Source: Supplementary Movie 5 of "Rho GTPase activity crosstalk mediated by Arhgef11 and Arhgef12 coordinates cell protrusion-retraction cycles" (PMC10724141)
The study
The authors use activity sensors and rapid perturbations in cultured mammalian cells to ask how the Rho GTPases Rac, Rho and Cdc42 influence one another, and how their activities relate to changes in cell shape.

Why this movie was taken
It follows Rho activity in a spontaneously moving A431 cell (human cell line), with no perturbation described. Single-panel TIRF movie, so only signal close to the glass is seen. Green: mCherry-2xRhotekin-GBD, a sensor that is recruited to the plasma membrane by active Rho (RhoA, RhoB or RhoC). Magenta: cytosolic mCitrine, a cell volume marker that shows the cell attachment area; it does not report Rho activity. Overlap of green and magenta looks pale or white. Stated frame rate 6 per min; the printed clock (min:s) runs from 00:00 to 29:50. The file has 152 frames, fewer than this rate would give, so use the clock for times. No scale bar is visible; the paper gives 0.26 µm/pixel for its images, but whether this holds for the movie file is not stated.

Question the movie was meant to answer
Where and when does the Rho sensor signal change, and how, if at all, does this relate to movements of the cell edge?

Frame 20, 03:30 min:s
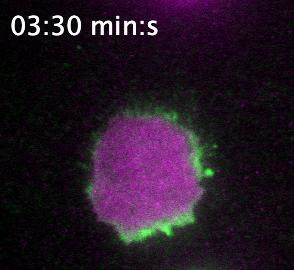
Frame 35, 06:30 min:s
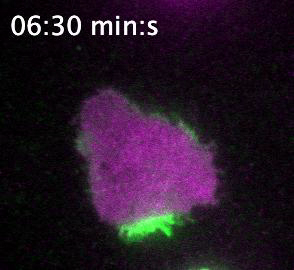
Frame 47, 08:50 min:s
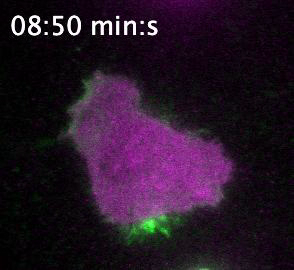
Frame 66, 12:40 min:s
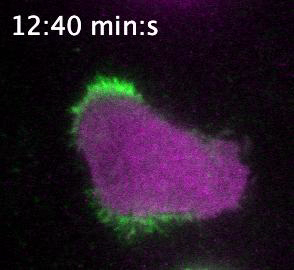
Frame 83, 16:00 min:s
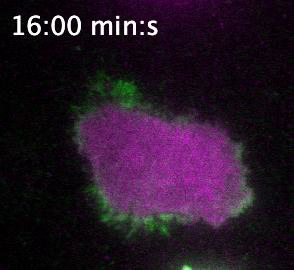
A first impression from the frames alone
Major Rho activations start at new sites at nearly even intervals of about 7-8 min. The cell starts its four large Rho episodes at about 00:20, 08:40, 16:00 and 22:50, each at a different stretch of margin. The intervals are roughly 8, 7 and 7 min. The site changes but the spacing stays similar, which suggests a cell-wide timer, a refractory excitable Rho/myosin network, or a protrusion-contraction relaxation cycle. With four onsets in one cell, chance regularity is possible. The briefer corner flash near 14:20 does not fit the series.

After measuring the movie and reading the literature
Four Rho bursts look evenly spaced, rhythm unproven
In one moving human cell, four large bursts of Rho activity begin at different parts of the cell edge roughly 6.5 to 8 minutes apart, but with one cell, four bursts and several smaller ones left out, this does not show that the cell keeps a rhythm.

The film follows one A431 cell for 30 minutes. Rho activity does not spread evenly round the edge: one stretch lights up and fades, then another. The first reader counted four large episodes beginning about 7-8 minutes apart. A rhythm cannot be established here: there is one cell and three gaps, no second Rho film, no inhibitor, and neither whole-edge rhythm test reached significance.

Unwrapping the edge into a space-time map confirms the four episodes: lower margin, upper-left cap, lower-right corner and upper-right shoulder. By one rule, half-rise times are 2:57, 9:51, 16:24 and 23:53, so gaps of 6.9, 6.6 and 7.5 min. Automatic detection restricted to large episodes gives similarly even gaps in 11 of 16 threshold settings. The evenness of the large four is more than the reader's eye.

It is also incomplete. A fifth large patch on the right is lit in the first frame and covers more of the map than three of the four. The first onset is cut off by the start. Adding the corner flash at 13:39 raises the variation of the gaps from 0.07 to 0.44, and with all automatic onsets the median is 0.64. Four events this even would be rare if complete and memoryless (p=0.009), but not if picked from seven or eight (0.13-0.21) or if a 5 min dead time separates events (0.16). Over the whole edge the spectrum shows no rhythm (p=0.97; 0.70 without normalisation), although the test finds a planted rhythm in 78-100% of runs. A test tuned to the claimed period is borderline (p=0.07-0.085).

The local biology is ordinary for this paper. At three of four sites the edge pushes out first and Rho rises as this slows or reverses, broadly as the authors report for 21 cells. The lower margin did not follow this, and at the cap Rho led the inward movement. Local delays run from about 6 to 12 min, so a fixed local delay does not explain the spacing.

The authors plot what appears to be this cell in Supplementary Fig. 4, including the separate patches, without comment on spacing. They measure cycle length per edge position instead. Regularity of Rho pulses at one place has been measured elsewhere. What is seen is a row of local switches in one cell. A whole-cell dead time remains possible and untested; a timer is unlikely.

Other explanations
1. Dead time or competition between sites (limiting factor, membrane tension or whole-cell contractility). About 27%. For: perimeter-mean Rho is low at ~8.6, 16.7 and 22 min, near three onsets; dead time makes CV 0.10 unremarkable; large episodes alone are fairly even. Against: right shoulder and lower margin overlap at 0-5 min, cap and lower-left start together at ~10 min, the flash begins while the cap is on. Mechanism untested.

2. Cell-wide timer of ~7 min. About 7%. For: evenness of the large four. Against: flash and reactivations break it; spectrum p=0.70-0.97 although the control usually detects such a rhythm; band test only p=0.07-0.085; one cell, three gaps, first censored.

3. Excitable Rho/myosin oscillator at the edge as source of the spacing. About 3%. For: such networks give pulses of measurable regularity (PMC7710677). Against: successive onsets are at different places, which needs coupling between sites; no myosin or ROCK data here.

4. Imaging artefact. Under 1%: onsets are local and at different times; no repeated frames.

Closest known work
Nearest for the events: PMC10724141 (source, opened). Same cell, episodes and Rho-retraction relation. Left as new: only the interval between onsets at different sites, measured in one cell and not established as a rhythm.

Nearest for the regularity: PMC7710677 (opened at passages). Interpeak intervals and CV of Rho pulses in U2OS, regularity dependent on GEF-H1; differs in raised GEF-H1 or nocodazole, and at least 10 peaks per trace at one place.

Also:
- PMC11378911 (opened at passages): excitable pulsatile Rho in HUVEC retractions, myosin 2 as slow negative feedback; no between-site timing in the passages read.
- PMC8942371 (opened at passages): RhoA/Rac1 aligned to local edge events in HT1080; no cell-wide interval in the passages read.
- PMC7380942 (opened at passages; abstract): Rac1/Rho oscillations at the front with waves to the rear in polarised cells.
- PMC4766498 (abstract only): Rho GTPase timing in induced protrusion and retraction.

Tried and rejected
- Whole-perimeter spectrum: no rhythm, p=0.97 and 0.70 without interior normalisation; control 100%/78% detection, 10% false.
- Sector-shift band test: borderline, p=0.07-0.085, with a working control.
- All automatic onsets at 16 settings: median CV 0.64; size-filtered: CV<=0.18 in 11 of 16. The second result favours the reader.
- Fixed protrusion-to-Rho delay: rejected, ~6 to ~12 min.
- Rule that protrusion always comes first: holds in 3 of 4, not for the lower margin.
- Rac and GEF movies as stand-ins: no rhythm, not a fair test.
- Artefacts of saturation or repeated frames: not supported.
- First detection script failed and was rerun.
- Could not be run: other Rho cells, longer film, ROCK or myosin inhibition.

